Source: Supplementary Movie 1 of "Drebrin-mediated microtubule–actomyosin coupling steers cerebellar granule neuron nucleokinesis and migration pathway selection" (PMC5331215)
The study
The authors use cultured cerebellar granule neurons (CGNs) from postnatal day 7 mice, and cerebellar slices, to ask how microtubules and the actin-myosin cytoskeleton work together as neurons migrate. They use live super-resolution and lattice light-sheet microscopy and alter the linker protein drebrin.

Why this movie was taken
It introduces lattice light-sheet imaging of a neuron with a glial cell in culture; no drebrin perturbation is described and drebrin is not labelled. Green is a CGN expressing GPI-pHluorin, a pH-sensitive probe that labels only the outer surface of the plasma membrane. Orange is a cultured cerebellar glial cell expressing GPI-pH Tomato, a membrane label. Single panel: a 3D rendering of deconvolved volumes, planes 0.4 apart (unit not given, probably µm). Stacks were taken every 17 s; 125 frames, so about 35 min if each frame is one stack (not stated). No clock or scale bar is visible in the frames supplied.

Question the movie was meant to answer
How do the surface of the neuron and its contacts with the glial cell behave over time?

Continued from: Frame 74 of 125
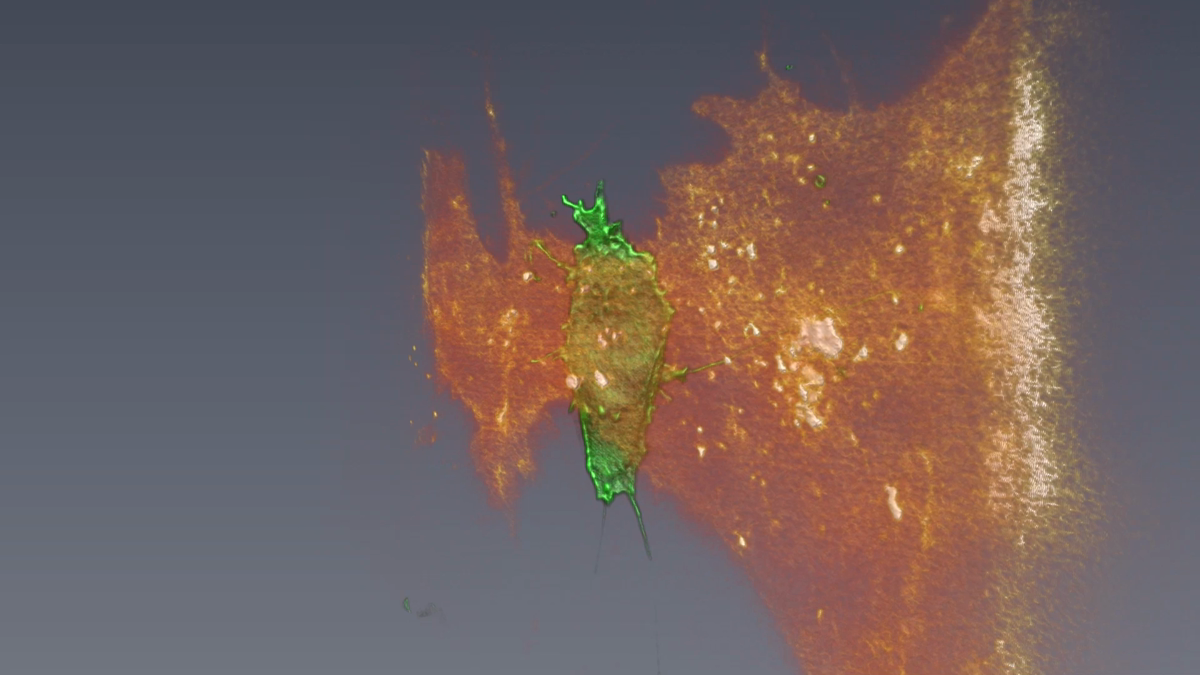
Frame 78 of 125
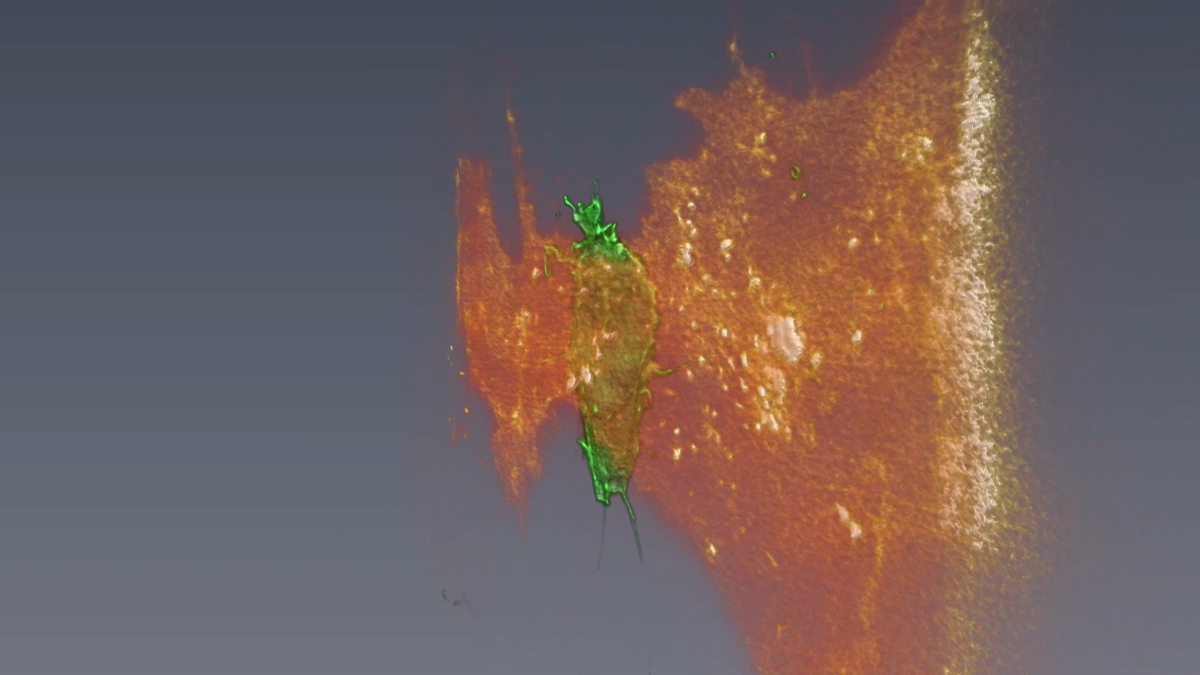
The neuron goes through one more abrupt round of edge remodelling with its soma still seated on the glial sheet; the slow narrowing of both cells is rotation. Near the forked end, the interrupted bend of the hooked process becomes one continuous, thicker strand again, ending close beside the same rounded glial spot with a slight gap. Actin-driven regrowth would explain this, as would membrane refilling a strand that had only thinned below detection. Renewed contact is not proven.

On the opposite flank, the long process shows a short, clear root and a faint thread that still leads toward the distant particle. Its outer shaft dims gradually even between changes, as the steeper view lays more glial membrane over it, so retraction is not shown. The fork becomes more compact, and a small side spur appears near the blunt end, whose thin prong persists.

In the glia, the largest membrane-rich body holds while smaller neighbours and the spots over the soma rearrange, consistent with vesicle traffic or refolding.

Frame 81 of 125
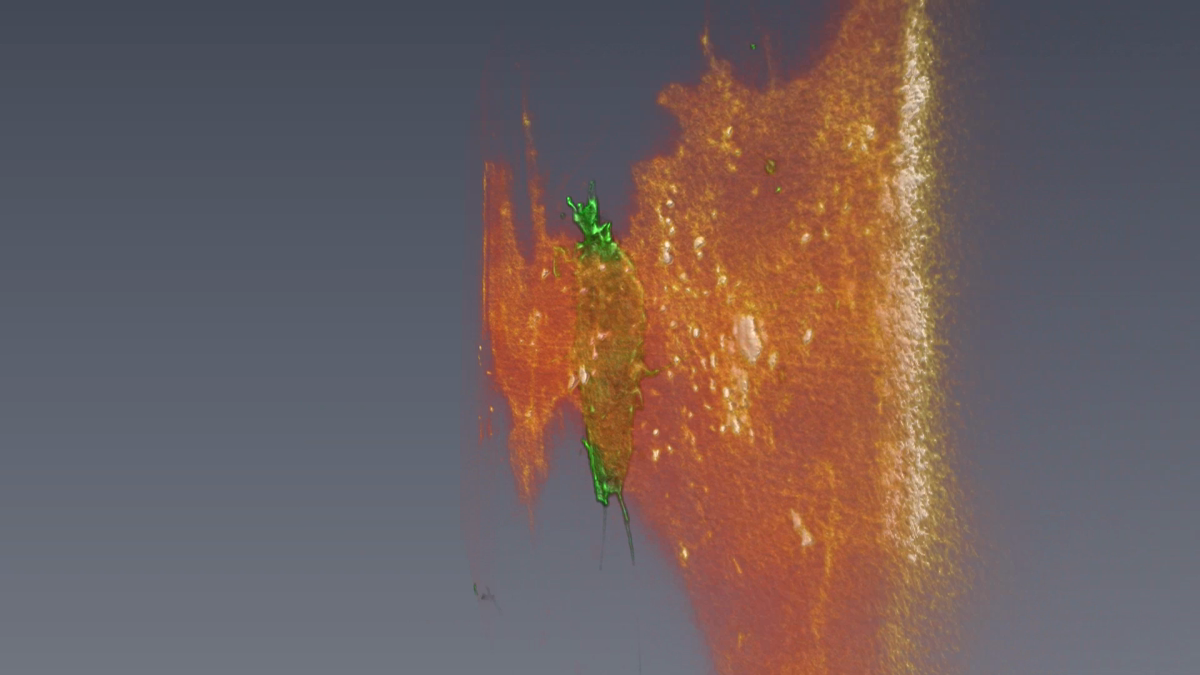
Neither cell visibly remodels over this interval. The neuron keeps its compact fork, the hooked flank process beside its glial spot, the short root with its faint thread on the opposite flank, and the thin prong at its other end. The soma and glial sheet narrow smoothly and together as the view turns, so this is neither contraction nor translocation. These frames probably all show one stack, so the restored hook cannot yet be called stable, and the unchanged glial bodies say nothing about vesicle traffic. The visible shaft of the long process shortens smoothly within that stack, so foreshortening and overlying glial membrane, not retraction, account for it.

The turning also informs the contacts. The ring-shaped particle and its small companion shift together, but less than the glial membrane spots around them, so they probably lie at a different depth from the sheet. That fits shed neuronal membrane sitting off the glial surface, as the edge-on view suggested, and argues against uptake by the glial cell; pHluorin brightness alone could not settle this.

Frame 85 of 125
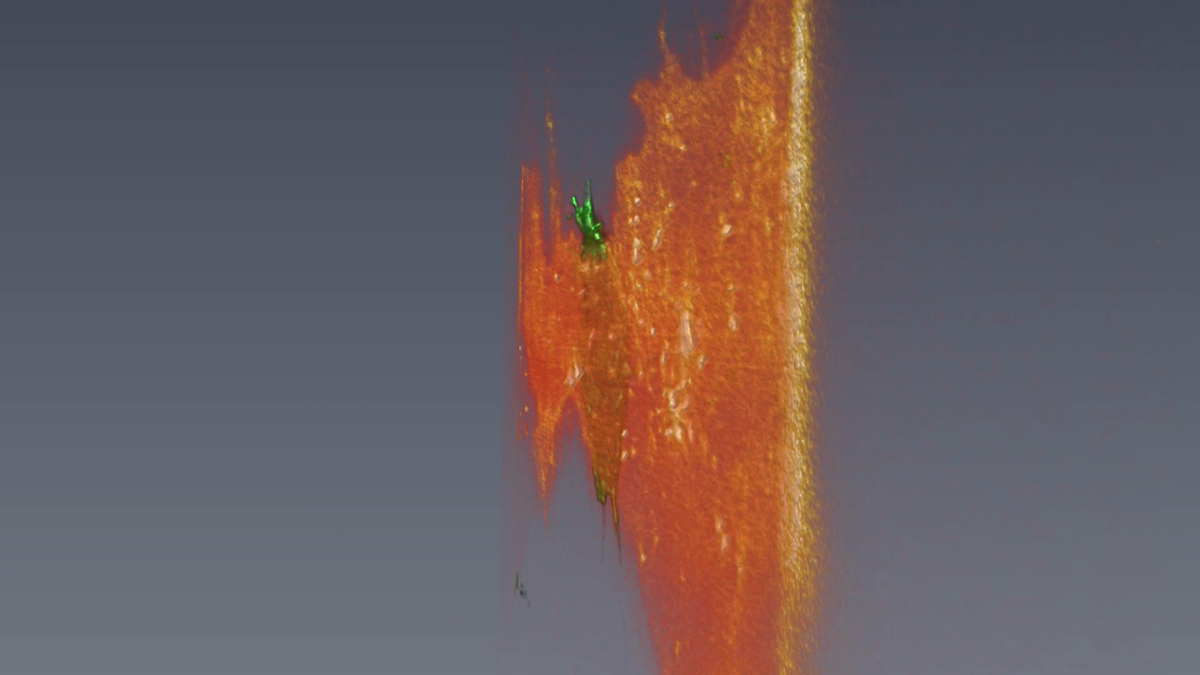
Both cells go through one round of remodelling right at the start of this interval, then hold. In the neuron, two small curved spurs on the flank below the long process's root are lost, and the short side spur near the blunt end shrinks away, probably by local actin disassembly. In the glia, a compact spot between the soma and the large membrane-rich body becomes elongated with a thin tail, a smaller spot beyond that body changes shape, and the loose bodies below it regroup, through vesicle traffic or refolding; the large body persists.

Through that step the neuron keeps its fork, the root of its long process with a faint thread leading from it, and its thin prong at the opposite end. The hooked process can no longer be judged. The soma shows no clear translocation; both cells narrow, and the soma, blunt end and ring-shaped particle dim, as the view turns toward edge-on behind more glial membrane.

The ring slides into line with a glial spot it had sat well beside, again placing it at a different depth from the sheet.

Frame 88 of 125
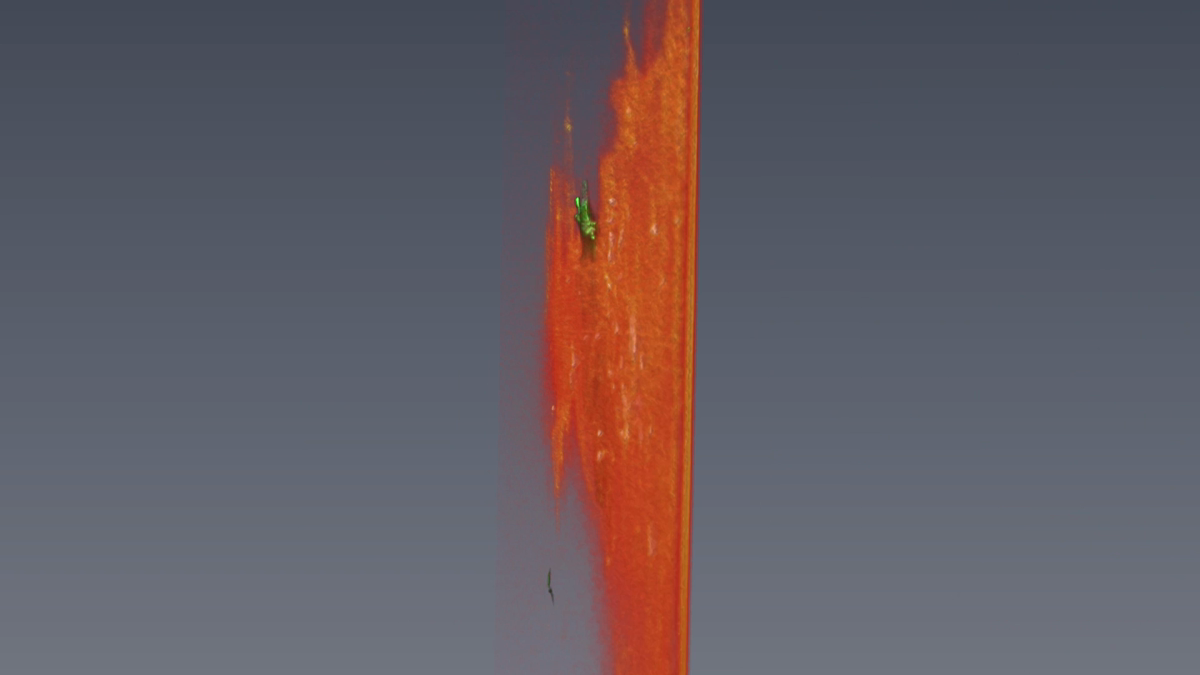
The neuron makes one small change at its forked end and shows no translocation. The prongs stay where they project through the notch in the glial margin, but at their base a short, pointed spur gives way to a cluster of small knobs in a single step, probably by local actin turnover. The smooth narrowing of both cells is the view turning almost edge-on. Near the glial cell's large membrane-rich body, which persists, a few smaller bodies look different after the same step. A small vesicle rearrangement or refolding is possible, though the steep tilt also alters their appearance.

The neuron's soma and blunt end fade because the oblique view places more glial membrane in front of them, so the loss is neither probe quenching nor engulfment. The exposed fork stays bright, which supports this and again fits a neuron lying on the far face of a thin sheet. The blunt end also slides behind the nearby glial margin as the view turns, so that end and that margin probably sit at different depths. The thin prong and the root of the long process can no longer be followed.

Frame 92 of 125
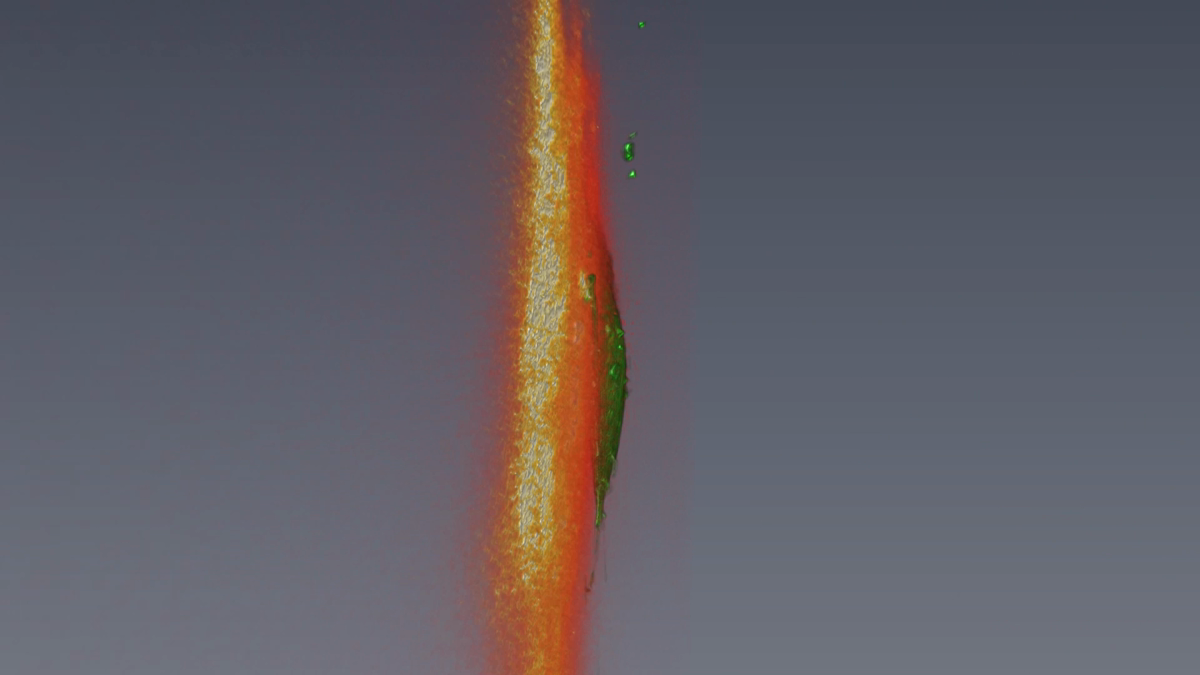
The neuron stays seated on one face of the glial sheet, and this second edge-on view supports the broad contact inferred earlier. As the view swings past edge-on, the soma reappears as a shallow dome that slopes to the glia at both ends, with no resolvable gap and no glial covering on its free face. This reappearance confirms that the earlier fading was overlap, not engulfment. It gives no sign of translocation, and the angle changes too fast to judge cortical remodelling.

At the lower, blunt end, fine threads run on past the soma close to the plane of the sheet, so the thin prong lost from view has probably survived.

The shed particles stand clear of the sheet, about as far out as the soma's crest. A pair near the soma slides in front of it through parallax, not fusion. Since the particles have stayed put, they may be tethered by unlabelled material. The glial cell's streaked bright band is where the imaged volume cuts it off, not membrane build-up.

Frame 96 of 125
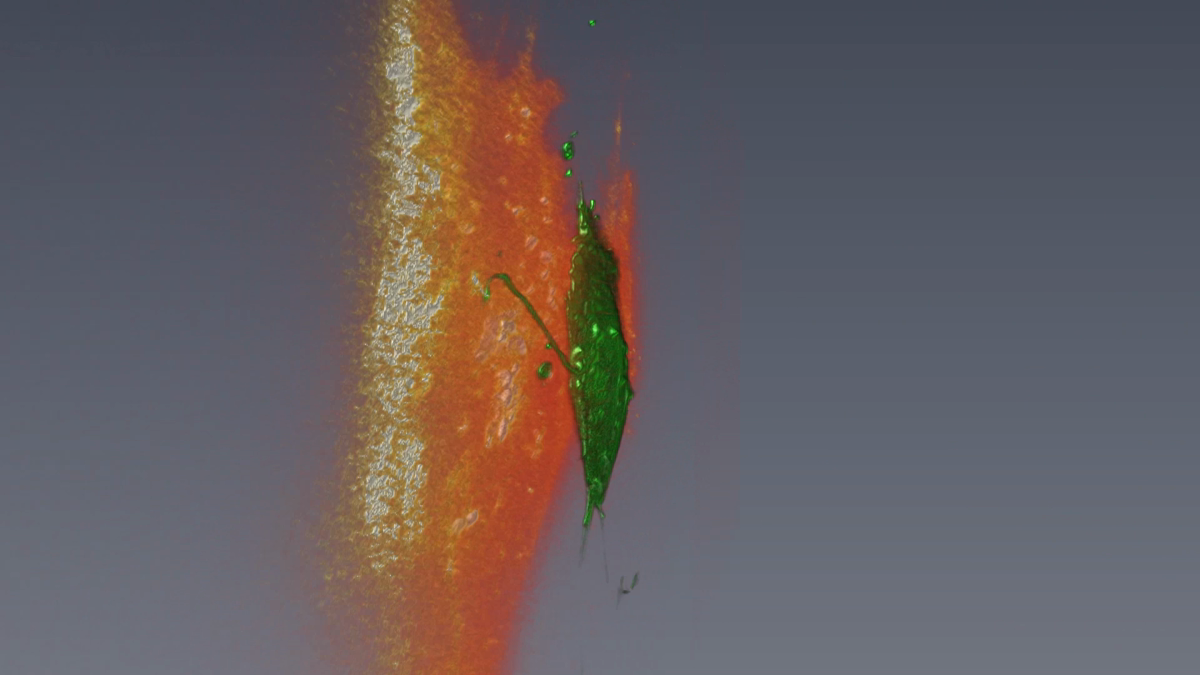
The neuron shows no clear remodelling or translocation here; the turning view now exposes its free face. That reveals a long, continuous process running from mid-soma across the glial cell to a bent tip. At edge-on the tip lies down against the sheet, near the base of the soma's dome, and as the view opens it stays beside the same pale spot. The process therefore probably follows the glial surface, where adhesion could hold it, though no adhesion molecule is labelled.

It is probably the process whose shaft had dimmed on the other face. Its unbroken length fits overlying glial membrane having hidden the shaft, though regrowth while it was out of view is possible.

The compact fork persists, emerging at the glial notch. At the opposite end, the stouter prong and two faint threads come back into view, so both have survived. A small, dim forked fragment beyond the glial margin slides from one side of these threads to the other as the view turns, so it lies at another depth and is not their tip. The ring-shaped particle slides clear of the soma by parallax, so it is not visibly being shed now.

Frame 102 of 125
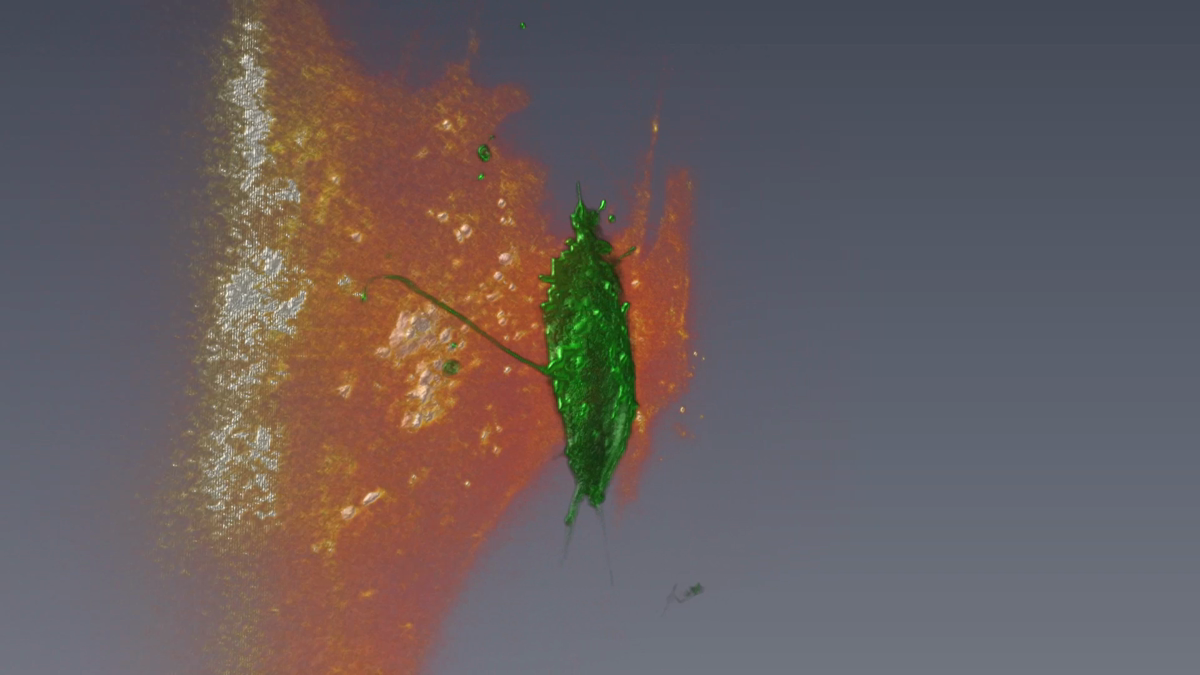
The neuron goes through two abrupt rounds of cortical remodelling while its soma stays seated on the glial sheet; the slow broadening of both cells is the view opening. In the first, several short filopodia appear along the flank away from the long process, from the forked end down to the blunt end, and folds on the free face are replaced by scattered knobs. In the second, short knobs and filopodia stand out along the other flank near the forked end, and the opposite end changes from a taper to a blunt edge with a side prong. Local actin assembly and disassembly, perhaps with myosin tension, could drive these changes.

The long process keeps its span across the glia through both rounds. Its curved distal segment thins, but its tip stays beside the same pale glial spot, as expected of a tip held in place, though adhesion remains unproven. The ring-shaped particle persists with its small companion, and both slide toward the glial cluster as the view turns.

In the glia, the large membrane-rich cluster and nearby spots regroup, consistent with vesicle traffic or refolding.

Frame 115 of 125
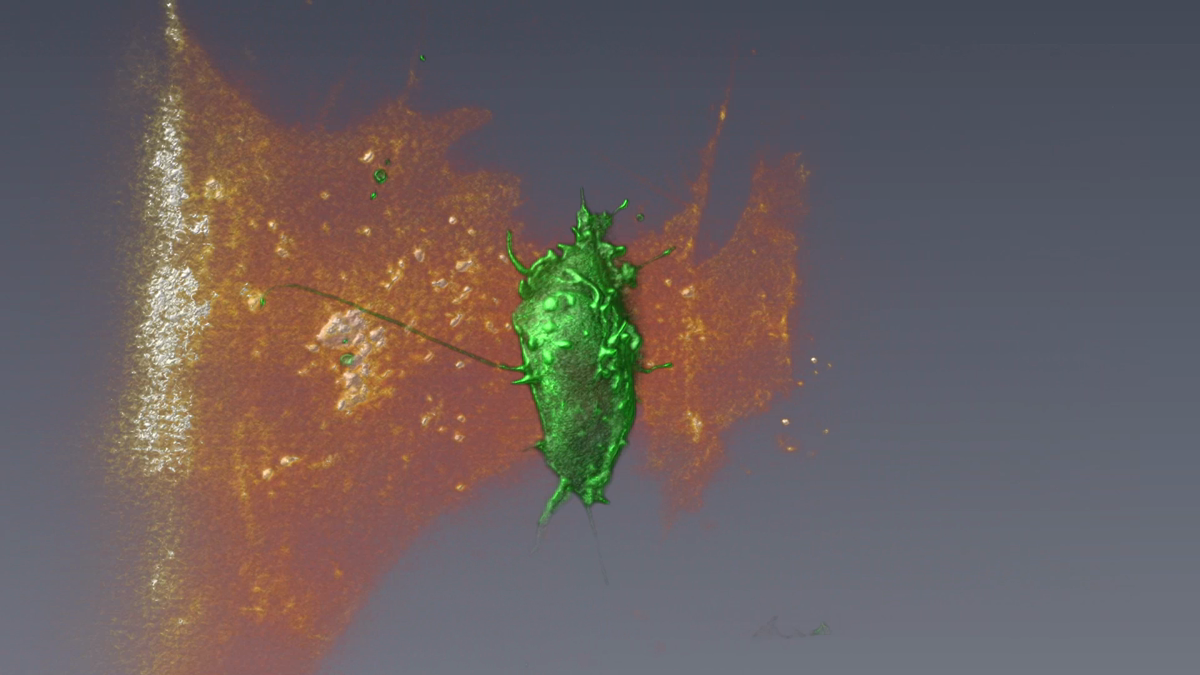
The neuron is remodelling its cortex vigorously, in two abrupt rounds, while its soma stays seated on the glial sheet without clear translocation. In the first round, the small knobs on its free face merge into or are replaced by long curved ridges and a bulging shoulder near the forked end. In the second, that shoulder becomes smoother and a long, curved filopodium stands out beside it. Actin assembly could push out the filopodium, while local myosin tension and pressure could bulge the shoulder; the changing view exaggerates the widening. The prong and fine thread at the opposite end persist.

The long process keeps its span through both rounds but becomes fainter and slightly thinner, mostly in the first, and its distal bend straightens, as expected under tension or with loss of membrane, although turning may add to this. Its faint tip still points to the same glial spot; adhesion is unproven.

In the glia, spots regroup around the persistent cluster. The ring-shaped particle that had lain between the soma and the cluster slides over the cluster with its small companion as the view turns. It fades against the bright cluster, then its ring shows clearly again, so this is overlap of separate depths and not uptake.

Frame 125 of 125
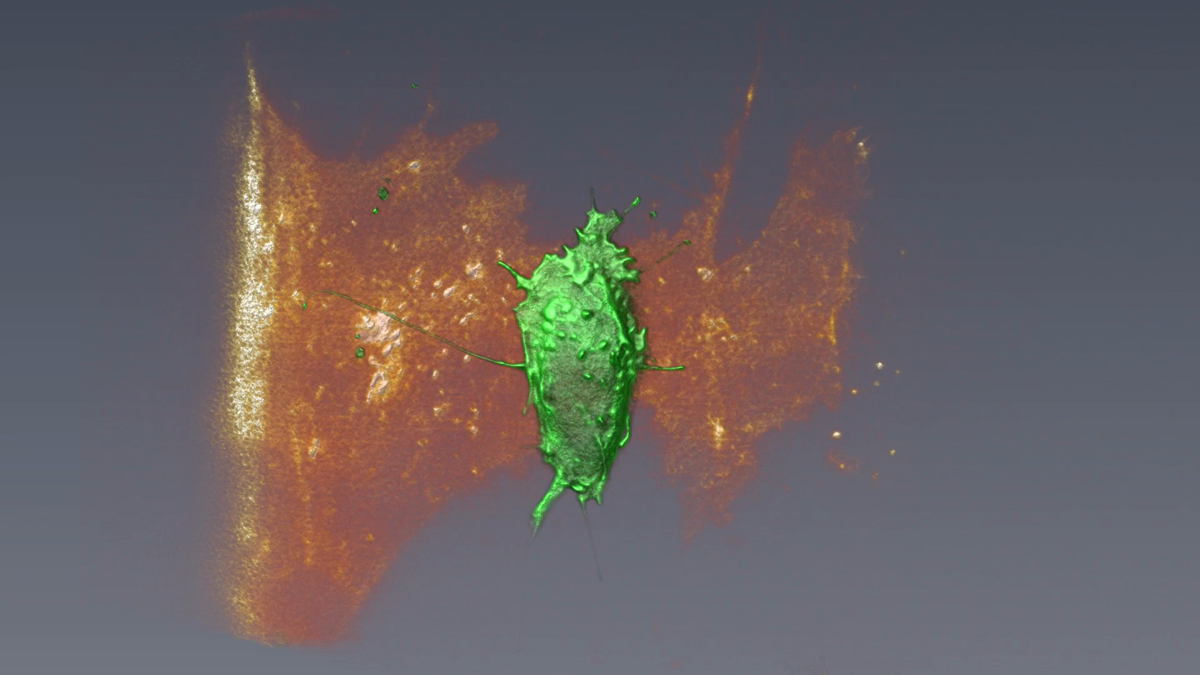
The neuron ends the movie still renewing its cortex, with its soma seated on the glial sheet and no clear translocation. In two abrupt rounds, the long curved ridges break up into short folds and scattered knobs, and the curved filopodium beside the shoulder straightens and ends shorter. The forked end broadens into a blunt, spiky head, while a mid-soma filopodium opposite the long process now stands out further. Local actin assembly and disassembly, perhaps with myosin tension, could drive this exchange.

The long process persists through both rounds. Its root loses its side prong and becomes a single smooth strand, while its faint tip stays near the same glial spot. Adhesion could explain this persistence but remains untested. The opposite end's prong and thread also survive.

In the glia, the large cluster reshapes and nearby spots regroup. The ring-like neuronal fragment slides smoothly from over the cluster to its edge as the view turns, so it probably lies at another depth, which argues against uptake into the cluster.

